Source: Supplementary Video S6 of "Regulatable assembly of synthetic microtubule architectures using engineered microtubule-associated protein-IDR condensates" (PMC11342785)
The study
The authors build synthetic proteins that pair TPPP, a small microtubule-binding protein from oligodendrocytes, with unrelated disordered sequences that form condensates, and test what they do to microtubules in vitro and in mammalian cells.

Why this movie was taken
It tests the condensates away from the cell's existing microtubule network. NIH3T3 cells express DDX4 condensate components (FRB-DDX4 fused to FusionRed-PixD and Citrine-PixE) and TPPP-tagBFP-FKBP; rapamycin links TPPP to the condensates. Cells were treated with 30 µM nocodazole for 6 h to depolymerise microtubules, then washed with cold medium on a 37 °C stage that rewarms gradually. Live fluorescence imaging, 60x objective. Three panels: FusionRed (red, DDX4-PixD condensate component), SiR-tubulin (green, tubulin/microtubules), merge. TPPP's own tag is not shown. Scale bar 5 µm. A clock is printed in the merge panel and ends at 02:00:00 (probably h:min:s; format not stated). The movie opens with a title card; the frame interval is not given.

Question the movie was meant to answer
After nocodazole washout, where and when does the tubulin signal change, and how does it relate to the FusionRed signal over time?

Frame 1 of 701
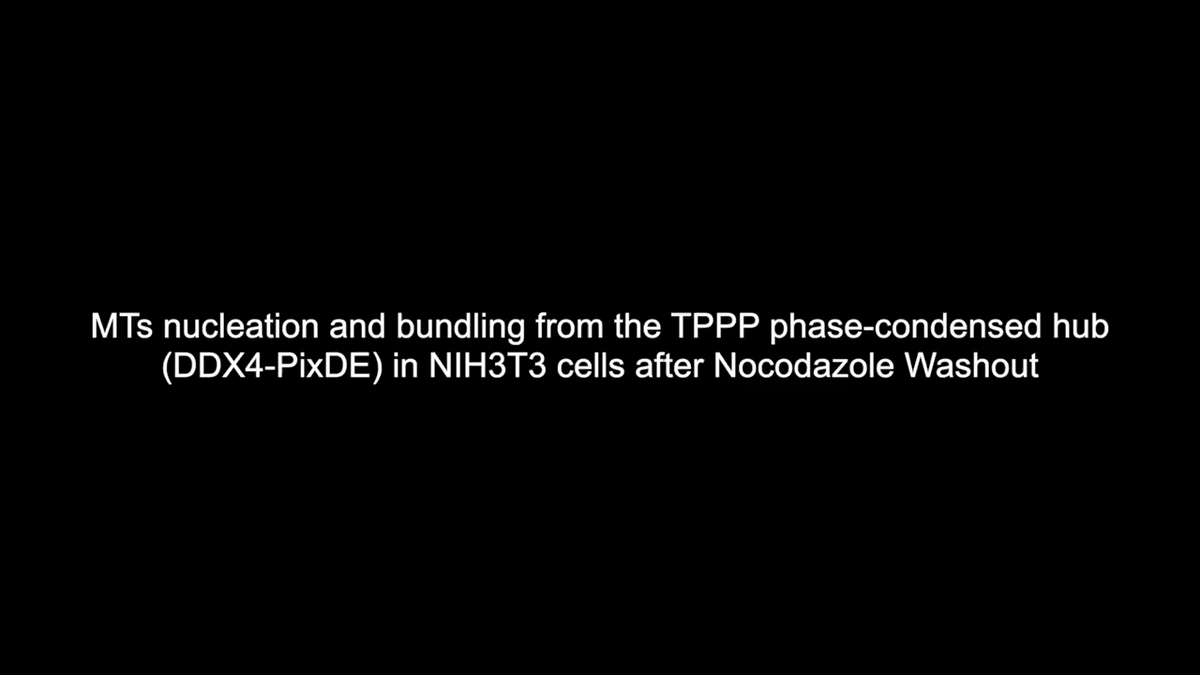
Fibroblast microtubules are polymers of αβ-tubulin, normally seeded by γ-tubulin ring complexes at the centrosome and Golgi, because starting a new filament from free dimers is slow. Nocodazole binds tubulin and shifts the balance toward disassembly. Once it is washed out, the freed dimers can polymerise again, while cold holds assembly back until the stage rewarms, so regrowth should begin wherever nucleation is easiest.

These NIH3T3 cells carry a possible rival to the centrosome. DDX4's disordered region, with the PixD/PixE pair, which assembles into multivalent complexes, forms condensates, and rapamycin bridges FRB to FKBP to load them with TPPP. TPPP binds and bundles microtubules and, in oligodendrocytes, has been linked to nucleation at Golgi outposts. A condensate could therefore concentrate tubulin, lower the nucleation barrier and bundle the products, or it could merely capture filaments started elsewhere. SiR-tubulin should help separate these by where signal first rises relative to FusionRed, although it is a taxane-based probe that favours polymer and may itself promote assembly.

The cells' state cannot be read yet: this frame is only a title card, and its "nucleation and bundling" is the authors' conclusion. From the protocol, the network should start largely depolymerised, which the first cell images must confirm.

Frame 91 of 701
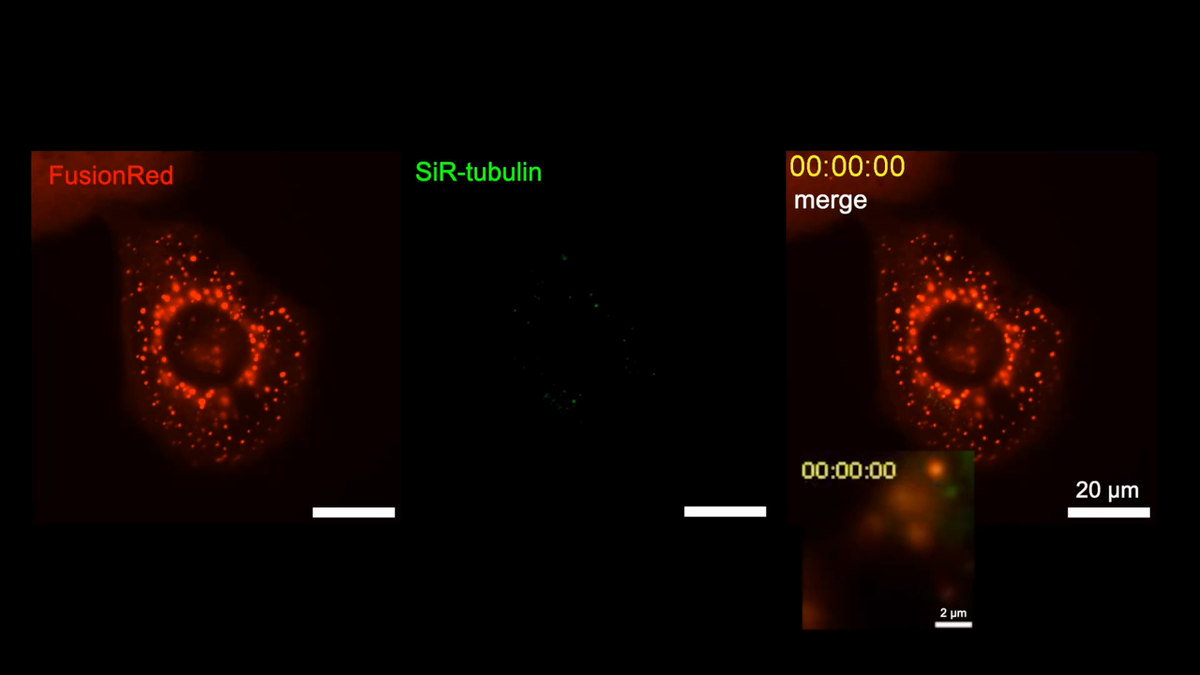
The cell starts washout with its condensates already assembled but no visible microtubule network, as the protocol predicted. At 00:00:00 SiR-tubulin shows no filaments and no bright centrosomal focus, only sparse, faint puncta. Weak filaments could fall below the displayed range, which is empty across most of the cytoplasm, but DDX4-PixD traces no filaments either. It fills about a hundred droplets: larger ones crowd around the nucleus, smaller ones scatter toward the periphery, and a few weaker ones overlie or sit within the dark nuclear area. These condensates therefore persist without an intact microtubule array, though the perinuclear crowding might date from transport or fusion before nocodazole, or simply reflect thicker cytoplasm.

Roughly one droplet in seven carries a tubulin punctum, more than expected by chance, while other puncta, including one in the magnified inset, lie beside droplets. They could be short surviving polymers, early seeds or dye trapped in vesicles. Because SiR-tubulin brightens mainly on polymer, condensates could already hold free dimers unseen. This is the baseline for regrowth; nucleation is not yet shown. The printed main scale bar is 20 µm.

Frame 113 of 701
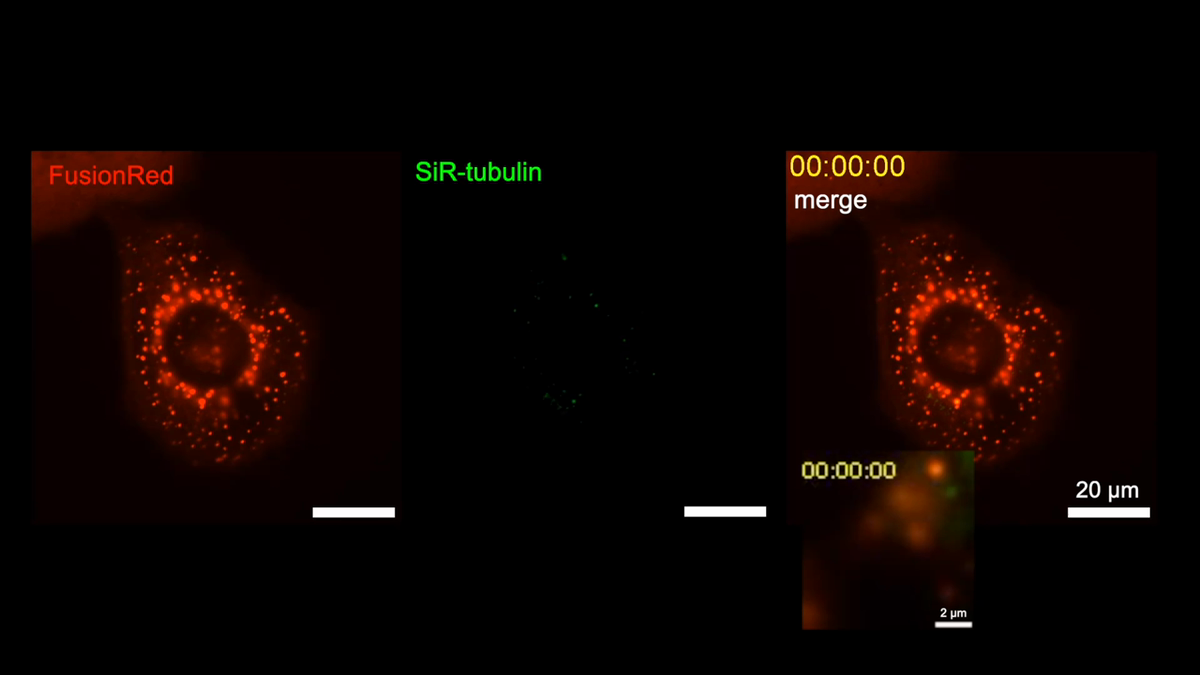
The cell has not advanced biologically over this interval. The clock still reads 00:00:00 and every DDX4-PixD condensate and tubulin punctum keeps its place, so this is most likely the same time point held on screen. The lack of movement therefore says nothing about whether the condensates are mobile, fusing or arrested, or how long tubulin takes to begin polymerising after washout.

The baseline does offer one place to watch: the faint tubulin puncta are densest in a small group just outside the nucleus, next to perinuclear condensates but largely not overlapping them. If these are surviving polymer or seeds near a centrosome or Golgi fragment, filaments might grow from there first. If TPPP-loaded condensates lower the nucleation barrier, tubulin should instead rise at many droplets across the cytoplasm, including peripheral ones far from this cluster.

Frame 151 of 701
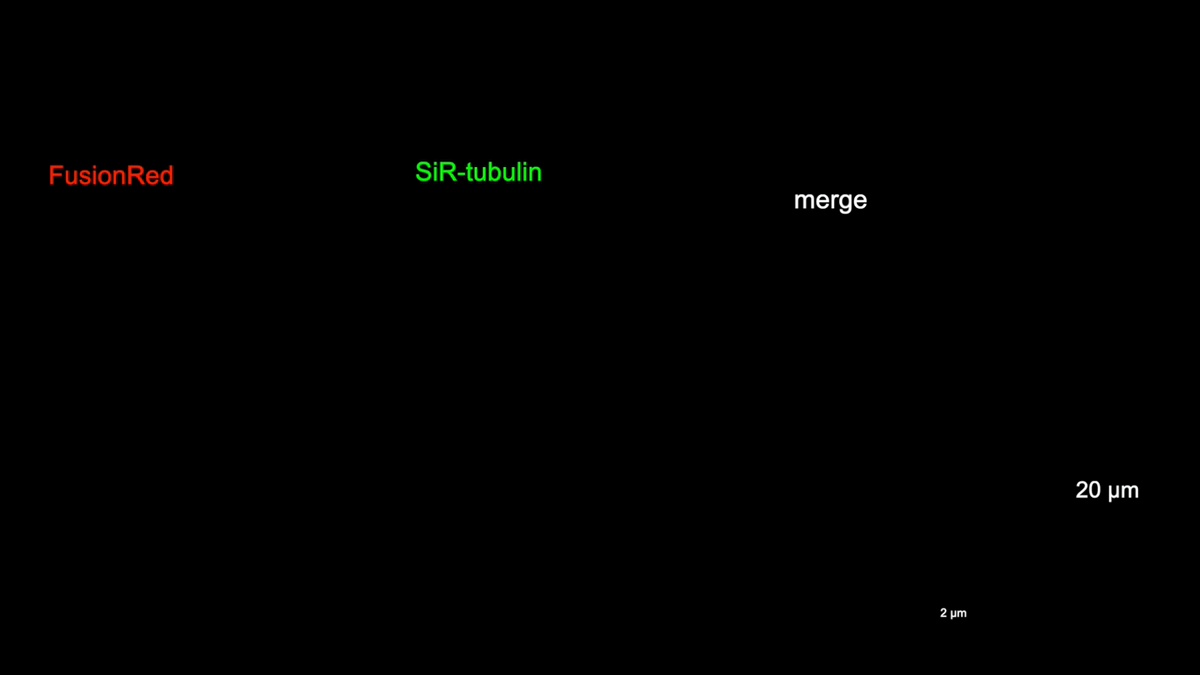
The cell's state cannot be read here. FusionRed, SiR-tubulin, the clock and even the scale bars are all missing, leaving only text labels, so this is a gap in the edited video and not a cellular event.

In particular, the DDX4-PixD condensates have not been shown to dissolve. PixD/PixE complexes are known to come apart in blue light, so dissolution is a real possibility in this system, but it would release FusionRed-PixD into the cytoplasm as a diffuse glow, and no signal remains even after strong brightening. Likewise, the lost tubulin puncta do not mean that the last polymer disassembled.

The time-zero state therefore remains the only evidence: condensates present, microtubules almost absent. When images return, the clock and the positions of the condensates should show whether this is the same cell and how much rewarming time has passed, before any new tubulin signal is read as regrowth.

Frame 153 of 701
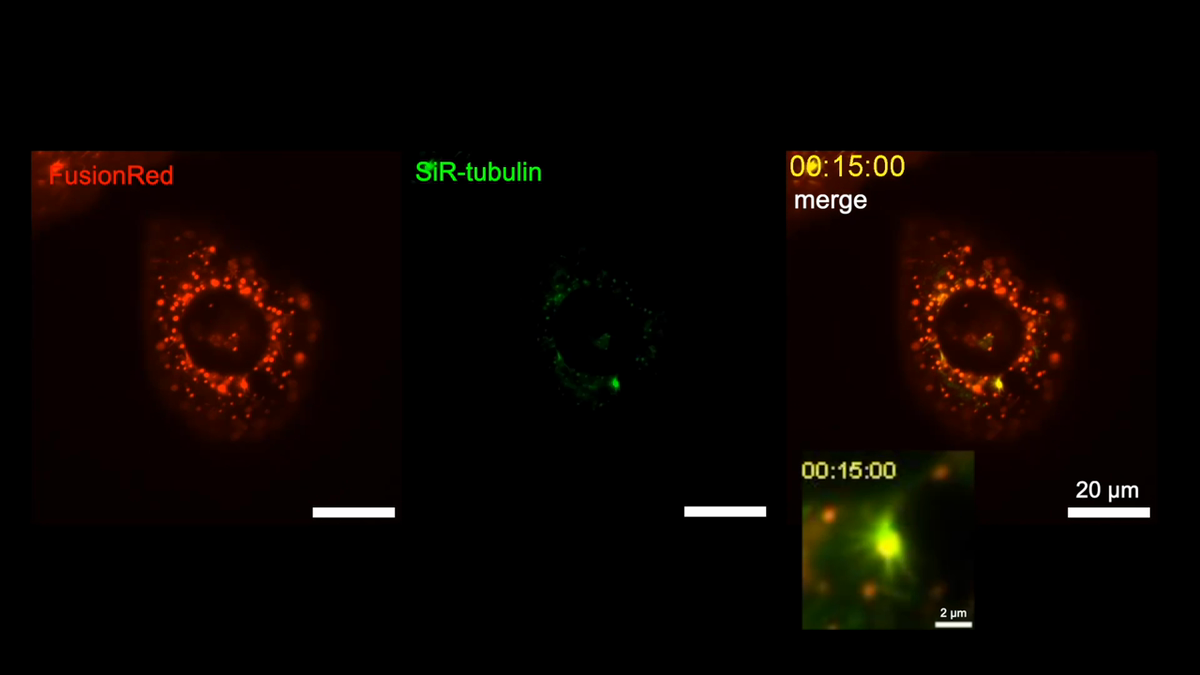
Microtubule regrowth has begun, strongest at one site. By 00:15:00 a place beside the nucleus has built an aster, with short filaments reaching about 2 µm from a bright core where SiR-tubulin and DDX4-PixD overlap. Radial growth from a compact centre implies local nucleation or anchoring, beyond simple capture of stray filaments. A condensate lay at about this place, next to the same dark vacuole, at 00:00, whereas the brightest early tubulin punctum was on another condensate roughly 5 µm away.

Weaker assembly is scattered. Tubulin now fills a patch in the nuclear area where a cluster of DDX4-PixD already lay, and short streaks appear around the nucleus. About half of the in-focus droplets now carry a small rise in tubulin, far more than neighbouring cytoplasm, though none of them has comparable rays.

This fits TPPP-loaded condensates concentrating tubulin or short polymer, with few reaching visible outgrowth. A single juxtanuclear aster is also what a recovering centrosome would make, so a condensate may have docked on the centrosome; a γ-tubulin or pericentrin marker would be needed to tell. The condensates remain abundant, so the blank interval was not their dissolution. The onset of growth falls somewhere in the unseen 15 minutes (reading the clock as h:min:s).

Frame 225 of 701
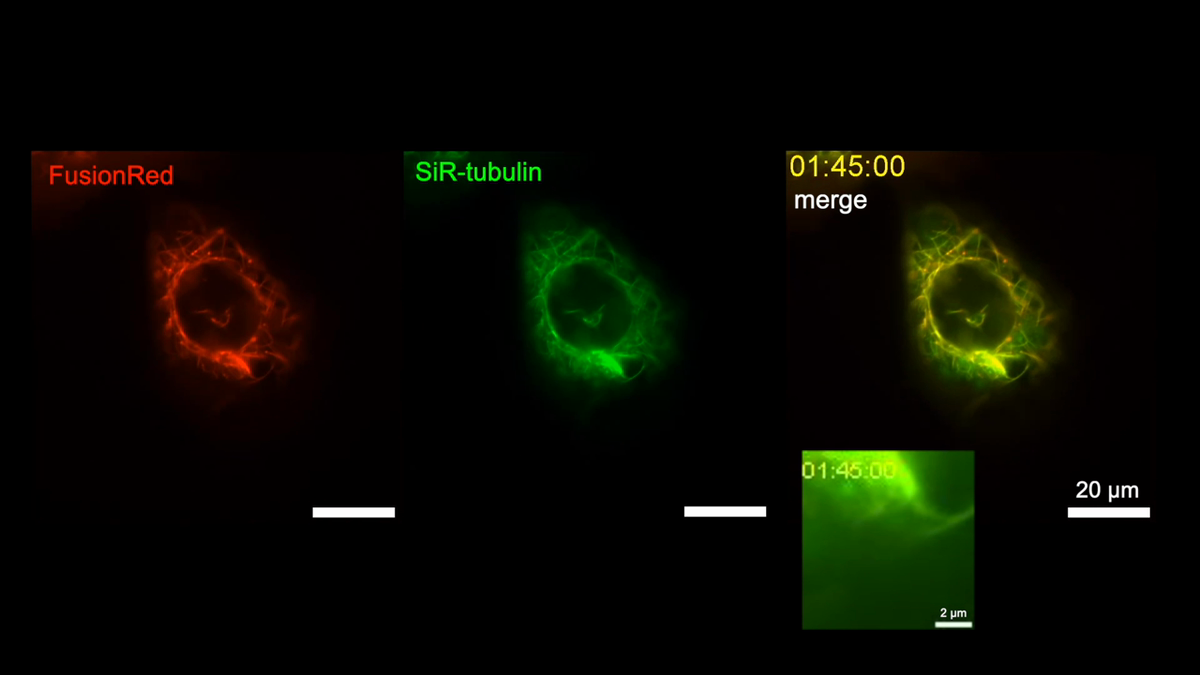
The cell has rebuilt a microtubule network, and its condensate material has moved onto it as the polymer grew. By 00:30:00 the juxtanuclear aster had stretched into a thicker bundle and SiR-tubulin streaks had spread through the perinuclear cytoplasm, with FusionRed already lining some of them. In-focus round droplets fell from about 70 at 00:15 to 50 at 00:30, 25 at 01:00 and 15 at 01:45. Most of the transfer was therefore complete by 01:00, when FusionRed traced much of the same curved network as tubulin, and by 01:45 the bundles were sharper and more continuous. A change of focus may hide some peripheral droplets.

Probably TPPP, tethered to DDX4 by rapamycin, binds the growing lattice, so droplets wet and spread along it as polymer surface increases. Partial PixD/PixE dissociation could contribute, since freed DDX4-PixD would still be tethered to TPPP.

The filaments encircle the nucleus more than they radiate from the aster, which fits scattered assembly plus TPPP bundling, though capture and rearrangement of aster-grown microtubules could look similar. The patch in the nuclear area also sharpens into short bundles; whether they lie inside, above or below the nucleus is unresolved.

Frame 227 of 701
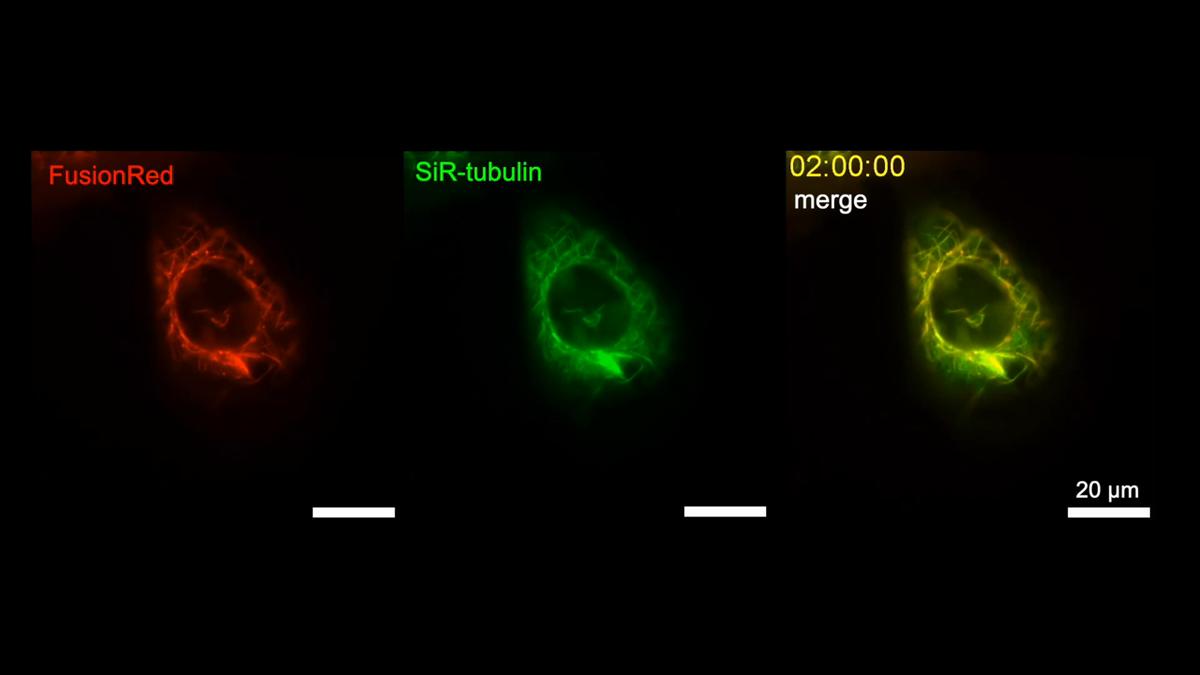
The rebuilt network changes little over these 15 minutes. Between 01:45:00 and 02:00:00 the perinuclear ring, the thick aster-derived bundle and the bent bundles in the nuclear area keep their overall form, with only small shifts in individual filaments. A faint streak leading outward from the thick bundle is clearer, but it could be new growth or a filament moving into focus.

DDX4-PixD still follows the tubulin bundles, with a few bright spots left along them and no return to the earlier droplet-filled state, as expected if tethered TPPP holds it there. TPPP bundles and stabilises microtubules in other work, which could help keep the curved bundles in place, but SiR-tubulin's taxane-like stabilisation could also contribute. Individual filaments could still be exchanging tubulin within these steady bundles. Without a TPPP-free control, neither the stability nor the perinuclear layout can be assigned to the condensates.

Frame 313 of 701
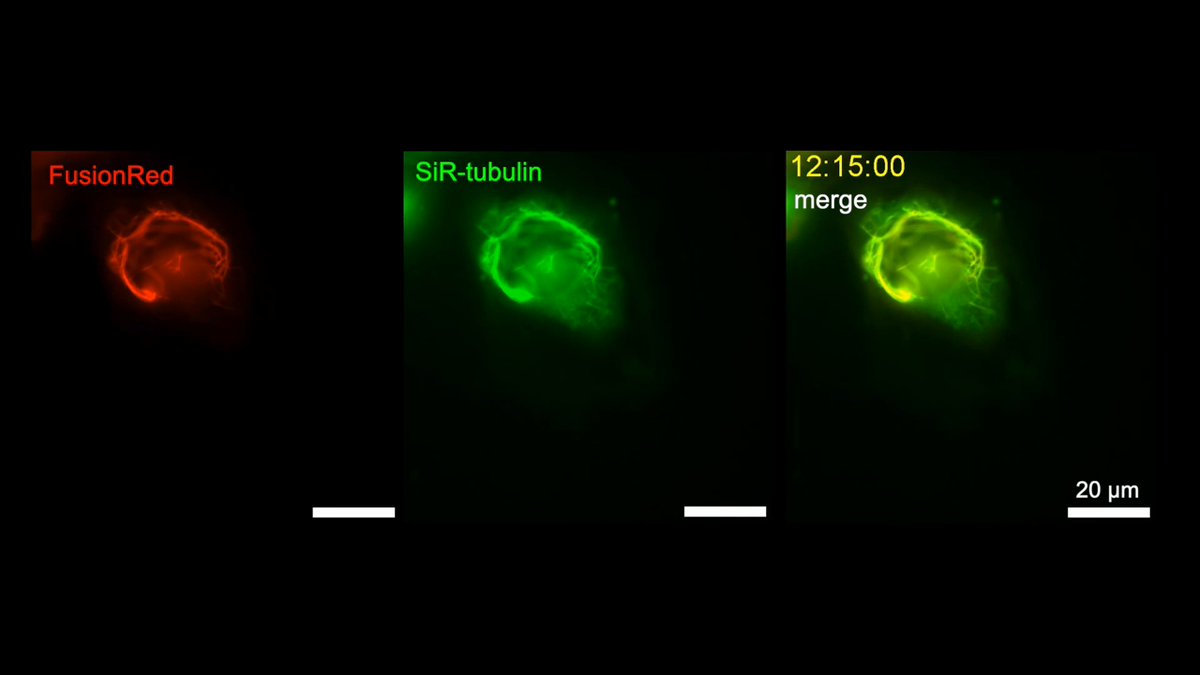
The cell remodels its network into a few thick perinuclear cables. From about 02:00 to 05:30 (h:min), the fine mesh around the nucleus thins as a dense ring thickens, and the aster-derived bundle loosens into a tuft. By 08:45 the ring has opened on that side into a crescent, which then changes little through 12:15.

DDX4-PixD stays on these cables for hours, supporting prolonged attachment, while the cytoplasm beyond the gap holds tubulin with little FusionRed. Probably multivalent TPPP-DDX4 crosslinks filaments into stable cables, with sliding or turnover removing looser ones. In other work, overexpressed TPPP forms dense perinuclear microtubule bundles that resist microtubule inhibitors (PMC4542545), but taxane-like SiR-tubulin could also promote bundling.

The cell has shifted roughly 15 µm toward its neighbour, probably by migrating, and the filaments in the nuclear area travel with it. Haze there suggests out-of-focus bundles or a changed cell height, so the gap may be partly a focus effect.

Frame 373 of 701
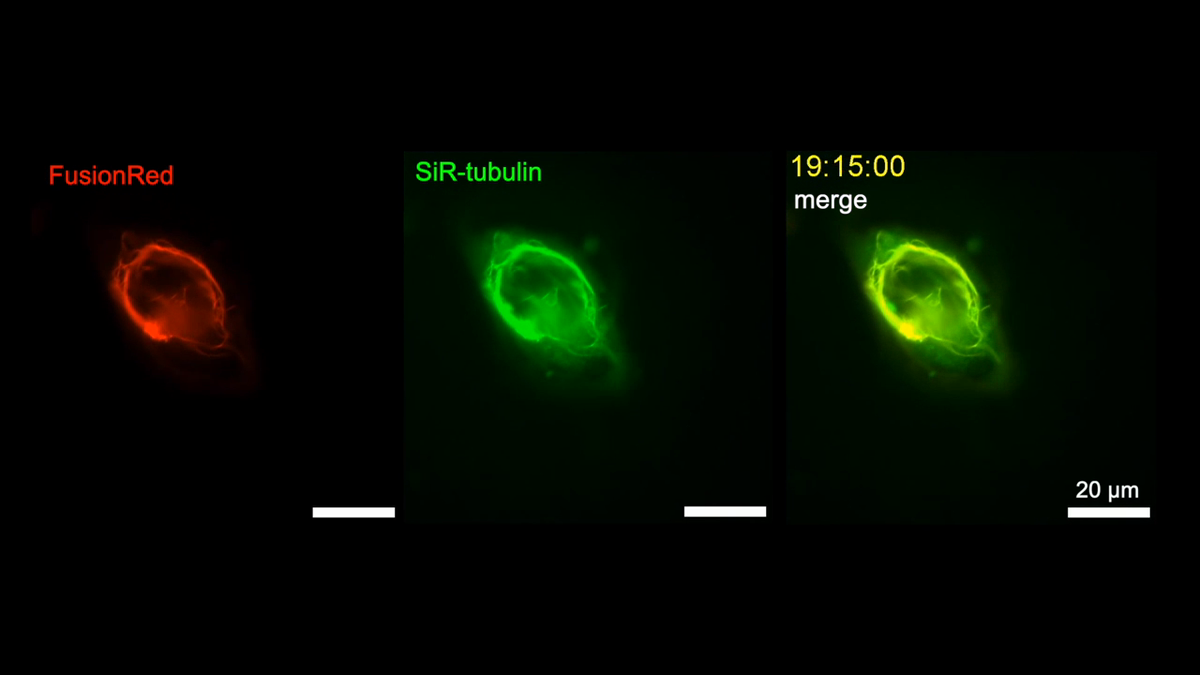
The cell is closing its perinuclear cage again. At 12:15 the gap held a tubulin mesh with little FusionRed. Between about 13:15 and 16:45 that mesh drew in and longer, curved filaments appeared, and by 19:15 thin bundles carrying both tubulin and DDX4-PixD nearly bridged the gap from the bright end of the crescent.

Probably the free filaments were gathered against the nucleus and crosslinked by TPPP-DDX4, although new growth or a focus change could also contribute. The bright end could be a dense bundle junction or a remnant of the original aster, but no centrosome marker settles this.

Meanwhile the cell narrows into a spindle shape, and from about 18:00 the ring elongates along the same axis. The cables therefore deform with the cell as a coherent but flexible cage, rather than fixing its shape. FusionRed stays on them without droplets re-forming, and short filaments persist in the nuclear area.

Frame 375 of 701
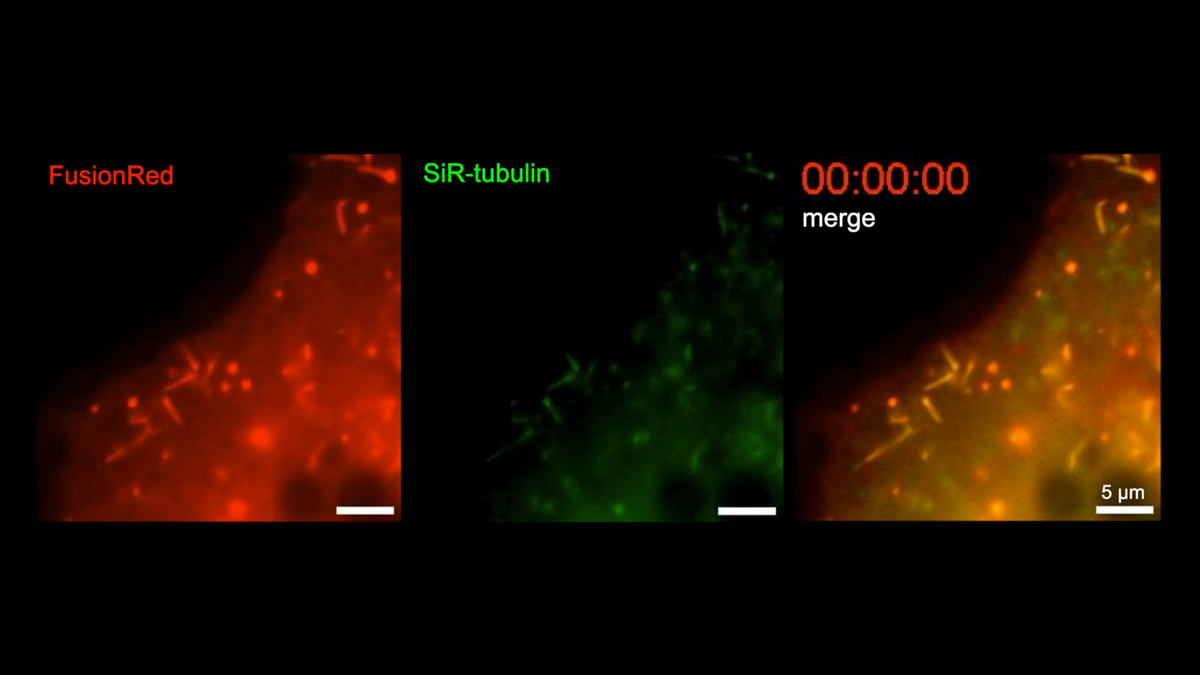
The movie now cuts to a higher-magnification view near the edge of a cell, apparently a different one, with the clock reset to 00:00:00; the perinuclear cage has not fallen apart. This cell already holds short microtubule rods or bundles, about 2–5 µm long, in the peripheral cytoplasm, so clock zero here is not a polymer-free baseline.

The rods carry both SiR-tubulin and DDX4-PixD along their length and point in varied directions, with no aster in view. That fits local, non-centrosomal assembly bundled by TPPP-DDX4. One near the upper edge of the field meets a droplet that is bright for tubulin too, as expected if condensates seed polymer. The rods could equally be nocodazole-resistant remnants, or filaments grown elsewhere and captured.

Most round droplets hold a small tubulin spot, including at least two of the three beside a rod cluster, but relative to their DDX4-PixD it is weaker than in the rods, and a few show almost none. Droplets can therefore hold some tubulin or short polymer before any visible rod, and they differ in how much. Diffuse FusionRed suggests a soluble pool that could also coat the rods. Only following droplets before and during rod growth can separate these.

